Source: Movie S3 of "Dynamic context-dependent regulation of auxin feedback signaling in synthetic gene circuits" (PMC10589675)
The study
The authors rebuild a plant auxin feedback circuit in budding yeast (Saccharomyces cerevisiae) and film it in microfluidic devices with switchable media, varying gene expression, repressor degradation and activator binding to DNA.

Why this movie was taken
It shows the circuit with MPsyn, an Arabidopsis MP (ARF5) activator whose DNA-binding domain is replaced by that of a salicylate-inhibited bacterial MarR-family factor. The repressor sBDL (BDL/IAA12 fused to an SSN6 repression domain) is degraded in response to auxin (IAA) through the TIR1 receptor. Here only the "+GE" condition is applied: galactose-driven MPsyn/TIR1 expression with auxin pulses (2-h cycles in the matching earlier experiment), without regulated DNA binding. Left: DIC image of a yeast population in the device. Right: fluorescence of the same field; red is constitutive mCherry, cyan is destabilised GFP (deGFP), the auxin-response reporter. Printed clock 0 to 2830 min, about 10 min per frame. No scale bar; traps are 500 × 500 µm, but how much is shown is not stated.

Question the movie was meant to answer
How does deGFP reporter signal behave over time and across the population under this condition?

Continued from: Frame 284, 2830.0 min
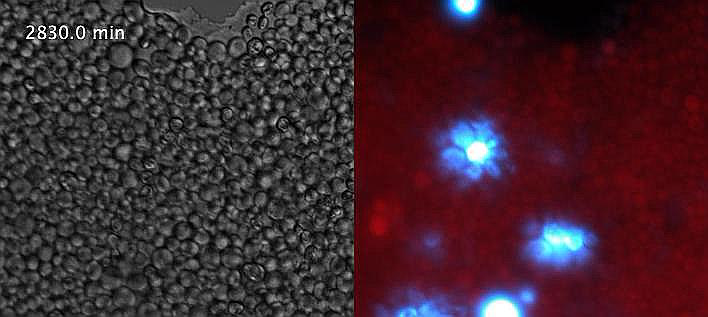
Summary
Budding yeast carry a transplanted auxin circuit. MPsyn sits on the deGFP promoter, and sBDL holds transcription down. Auxin, through TIR1, directs sBDL to destruction and frees MPsyn, while galactose sets the supply of MPsyn and TIR1. Because deGFP is short-lived (a comparable yeast GFP-PEST reporter has a half-life under 30 min [PMC7136757]), sustained signal should require continuing synthesis.

Throughout 0–2830 min the trap stayed full of mCherry-positive cells, and only a minority expressed deGFP clearly. After a small early wave peaking near 170 min, six larger waves began near 300, 650, 1050, 1440, 1880 and 2370 min and crested near 480, 840, 1250, 1660, 2120 and 2620 min. Intervals between onsets lengthened from about 6 to 8 h. Weak expressers usually faded first, often within an hour or two. Strong ones persisted for hours, and several later shut off in view (940–1060 and 2290–2500 min). Others left by growth, still on, and a few vanished within 10 min (1270–1280 and 2650–2660 min), probably by lysis or displacement. The last wave was decaying at 2830 min. Recapture of MPsyn by returning sBDL probably explains shutoff, but sBDL was not imaged.

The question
Under expression and auxin control alone, deGFP comes in recurrent waves that are shared in time but uneven in amplitude. Different parts of the trap turn upward within an hour or so of each other at most onsets, far more often than independent timing would give, and mCherry stays steady, so focus or exposure does not explain the waves. Only scattered cells and clusters respond strongly, however. They differ in gain and shutoff, and some run against the trend. Low phases near 300, 1460 and 1890 min and inductions at 310–480, 1920–2050 and 2380–2580 min show this best. The movie answers only partly how well the circuit follows its input, because no auxin or galactose trace is shown, saturation hides peaks, scattered light inflates the area around bright cells, and growth removes cells. It cannot by itself show what salicylate control adds.

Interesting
First, responders form compact clusters or files, while touching cells stay dark. Responsiveness may be inherited through MPsyn/TIR1 levels, galactose-promoter state, or a lost or silenced component. In other yeast, galactose induction can be long delayed and highly variable between cells, depending on past nutrients [PMC5293160]. Moderately sure; ancestry was not traced. Test: track lineages with tagged MPsyn, TIR1 and sBDL, and genotype sorted dark cells.

Second, the waves recur every 6–8 h, with lengthening intervals, and not every 2 h. Shared onsets argue against independent random bursting. Either the input itself slows, or cells integrate several pulses because sBDL and MPsyn/TIR1 recover slowly; another auxin-degraded protein in yeast needed at least 300 min to regain its level after auxin removal [PMC5498663]. The paper's movie combining expression and DNA-binding control shows a ripple of about 2.2 h in deGFP, so this reporter can follow faster changes. The timing is well supported, its cause is not, since the actual input is unknown. Test: record a tracer dye in the medium, vary the pulse period, and compare with constant auxin using single-cell traces.

Third, the brightest cells stay on for hours while dim ones fade quickly. MPsyn may outnumber returning sBDL, or abundant deGFP may overload its own degradation; a common decay from a higher starting level would also look partly like this. The persistence is clear, its cause uncertain. Test: chase deGFP with cycloheximide in bright and dim cells at unsaturated exposure, and measure reporter mRNA.

